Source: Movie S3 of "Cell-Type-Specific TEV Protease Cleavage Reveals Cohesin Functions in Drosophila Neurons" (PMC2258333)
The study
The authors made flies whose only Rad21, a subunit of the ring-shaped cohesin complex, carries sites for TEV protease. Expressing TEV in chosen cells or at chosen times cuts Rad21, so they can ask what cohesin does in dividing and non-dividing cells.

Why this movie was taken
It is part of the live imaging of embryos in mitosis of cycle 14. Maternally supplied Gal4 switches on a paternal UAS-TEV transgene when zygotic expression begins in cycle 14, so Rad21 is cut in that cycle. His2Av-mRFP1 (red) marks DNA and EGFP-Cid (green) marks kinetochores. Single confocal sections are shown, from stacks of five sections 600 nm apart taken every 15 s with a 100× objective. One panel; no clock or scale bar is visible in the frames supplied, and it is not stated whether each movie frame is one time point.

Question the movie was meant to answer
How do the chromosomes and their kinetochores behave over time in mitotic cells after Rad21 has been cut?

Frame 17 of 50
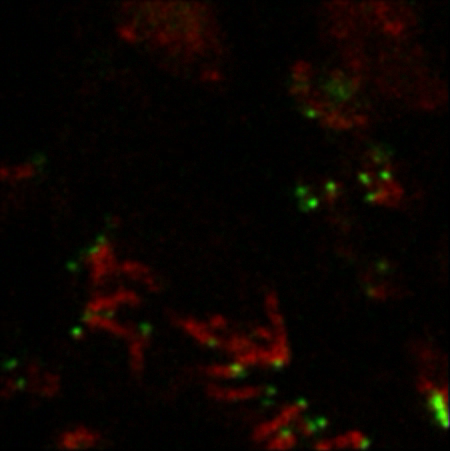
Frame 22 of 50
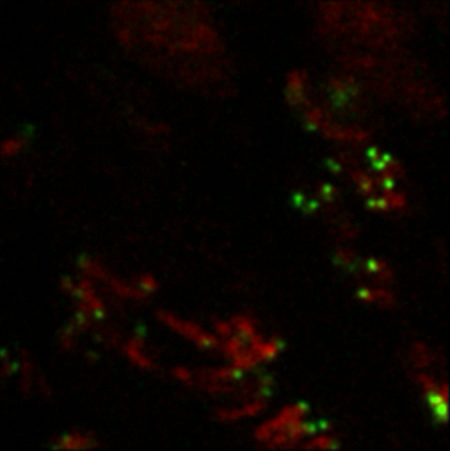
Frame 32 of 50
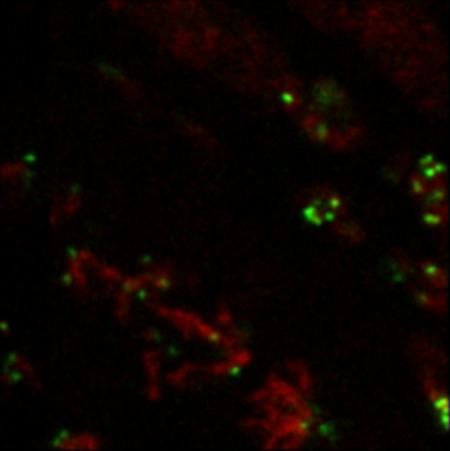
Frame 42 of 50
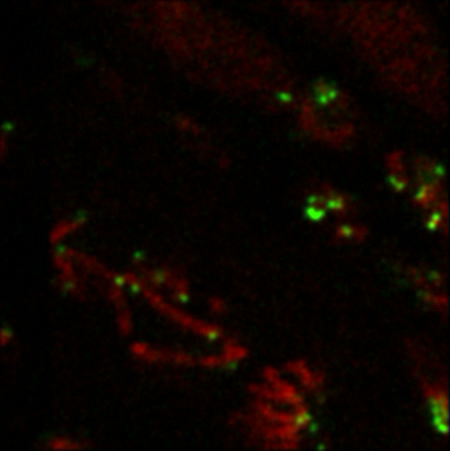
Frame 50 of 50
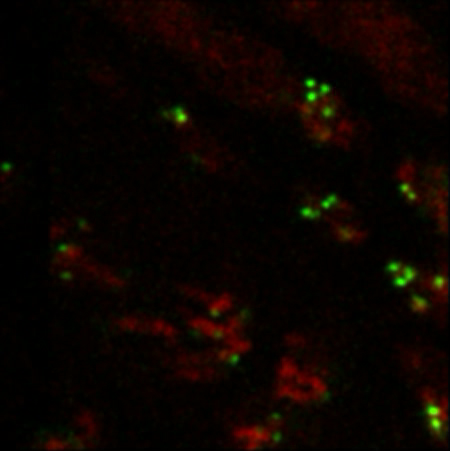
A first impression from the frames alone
A chromatid waits, then crosses most of the spindle toward the opposite pole. Seen: at matched depth, the Cid-tipped arm hardly closes on a far-group kinetochore from frame 32 to 37. It then advances by similar steps from 37 to 42 and from 42 to 47, while that far-group kinetochore stays nearly in place. Known: a chromatid without a sister lacks normal bipolar tension, and error correction can release its attachments. Inference: one kinetochore may capture opposite-pole fibres abruptly and then be pulled steadily, rather than drift. The pause followed by a run is more informative than crossing alone. The 42 to 47 step spans an image discontinuity after frame 45, so the late identity is less secure.

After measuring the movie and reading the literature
Lone chromatid lingers, then glides to opposite pole
In one fly embryo cell whose cohesin had been cut, a freed chromatid moved little and then glided steadily from near mid-spindle to the right-hand chromosome group, an event the authors already describe and illustrate with a neighbouring chromatid of the same cell.

When cohesin is cut before mitosis, sisters part too early and each chromatid meets the spindle alone. The first reader saw one chromatid wait and then cross toward the far pole. The run is real, the wait is weaker than it looked, and the kind of event is already in the paper. What drives it could not be tested, because neither microtubules nor Aurora B are followed here.

The movie plays raw stacks; five frames are one sweep, 15 s. Against the right-group kinetochore that the reader used, the gap at matched depth is 80, 78, 70, 71, 44 and 17 px in frames 22 to 47. A second right-group kinetochore and a left-group one also give 20-28 px per sweep in the last two steps, so the run does not depend on the reference. The stop does: between frames 32 and 37 the change is about 0 px with one reference and 8-9 px with the other two, and the two right-group references themselves shift by 9 px. I call it a slow phase. Sharp and smooth onsets fit equally well, so abrupt capture is not shown.

The reader feared that different spots were linked across sweeps. Within sweeps 8 and 9 the spot advances slice by slice, and the next sweep resumes where the last ended. A straight line fits frames 36-48 with 1.7 px error, against 6.0 px for movement only between sweeps. In sweeps 5-7 there is no such advance. A neighbouring spot nearly overlaps in frames 31-35 and the picture jumps after frame 30, so earlier identity is insecure. The tracked run covers under half of the distance between groups.

A second kinetochore just below does the same earlier: 65, 63, 43, 28 and 13 px. That makes two of two tracked crossings, in one cell; both were chosen because they cross. The authors show this second one. Figure S2B matches frames 17, 22, 27 and 34 or 35 turned by 90 degrees, by eye. The text says chromatids lose attachment, reorient and move between poles, and the caption describes left-to-right reorientation. Later fly work describes cycles of attachment and detachment.

Seen: slow phase, then directed, kinetochore-first movement to the right group. Inferred: attachment to the right pole and pulling by its fibres. Open: detached wait or balance of opposing pulls. New here is one more chromatid and a timing curve, a small addition.

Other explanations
1. Different kinetochores linked across passes. For: crowding in frames 31-40, jumps after 30 and 45. Against: slice-by-slice advance in passes 8-9 and no reset at the next pass; mover and reference A shift together in depth from 45 to 47. About 10% for the run, about 35% for identity before frame 31.
2. Stage, tissue or spindle movement. For: the field jumps, and A and B move up to 9 px relative to each other. Against: three references give a 20-28 px gain per pass. Under 3% for the run, but it may account for the apparent full stop in frames 32-37.
3. Tilted structure read as motion. For: the neighbour shows some slice trend in pass 9. Against: no reset between passes and no such trend in passes 5-7. Under 5%.
4. Slow phase is a tug-of-war between both poles (merotelic), not a detached wait. For: little net movement near mid-spindle. Nothing in the movie excludes it. About 35%.
5. Late separation of a sister pair, with the neighbour as sister. For: two spots 15 px apart in frame 38; the paper reports asynchronous splitting. Against: the neighbour does not go to the left pole. About 10%.
6. Passive drift. Against: directed motion that ends at the right group. About 3%.

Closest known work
PMC2258333 (source, opened): same movie; same kind of event in text, caption and Figure S2B, shown with another kinetochore of the same cell.
PMC6168270 (Carvalhal 2018, opened), nearest other paper: in fly embryos with TEV-cut cohesin, isolated chromatids 'undergo cycles of attachment and detachment driven by the error-correction machinery', citing Oliveira 2010 and Mirkovic 2015, neither of which I found or opened. Same cut protein and mechanism; differs in TEV injection into metaphase-arrested early embryos.
PMC3149067 (opened): human cells in long arrest scatter single chromatids and reactivate the checkpoint; no such crossing in the passages read.
Left as new: a second crossing chromatid in this cell and its timing curve.

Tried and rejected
Rejected for the run: stage or spindle motion, tilt, mislinking. Rejected: that this is the chromatid arrowed in Figure S2B; it is a neighbour. Withdrawn after the second check: a full stop in frames 32-37 (depends on the reference) and switch-like onset (smooth fit equally good). Not done: tracking in Movies S1, S2, S4 (overview only); speed in micrometres (no scale); any test of Aurora B or microtubules.

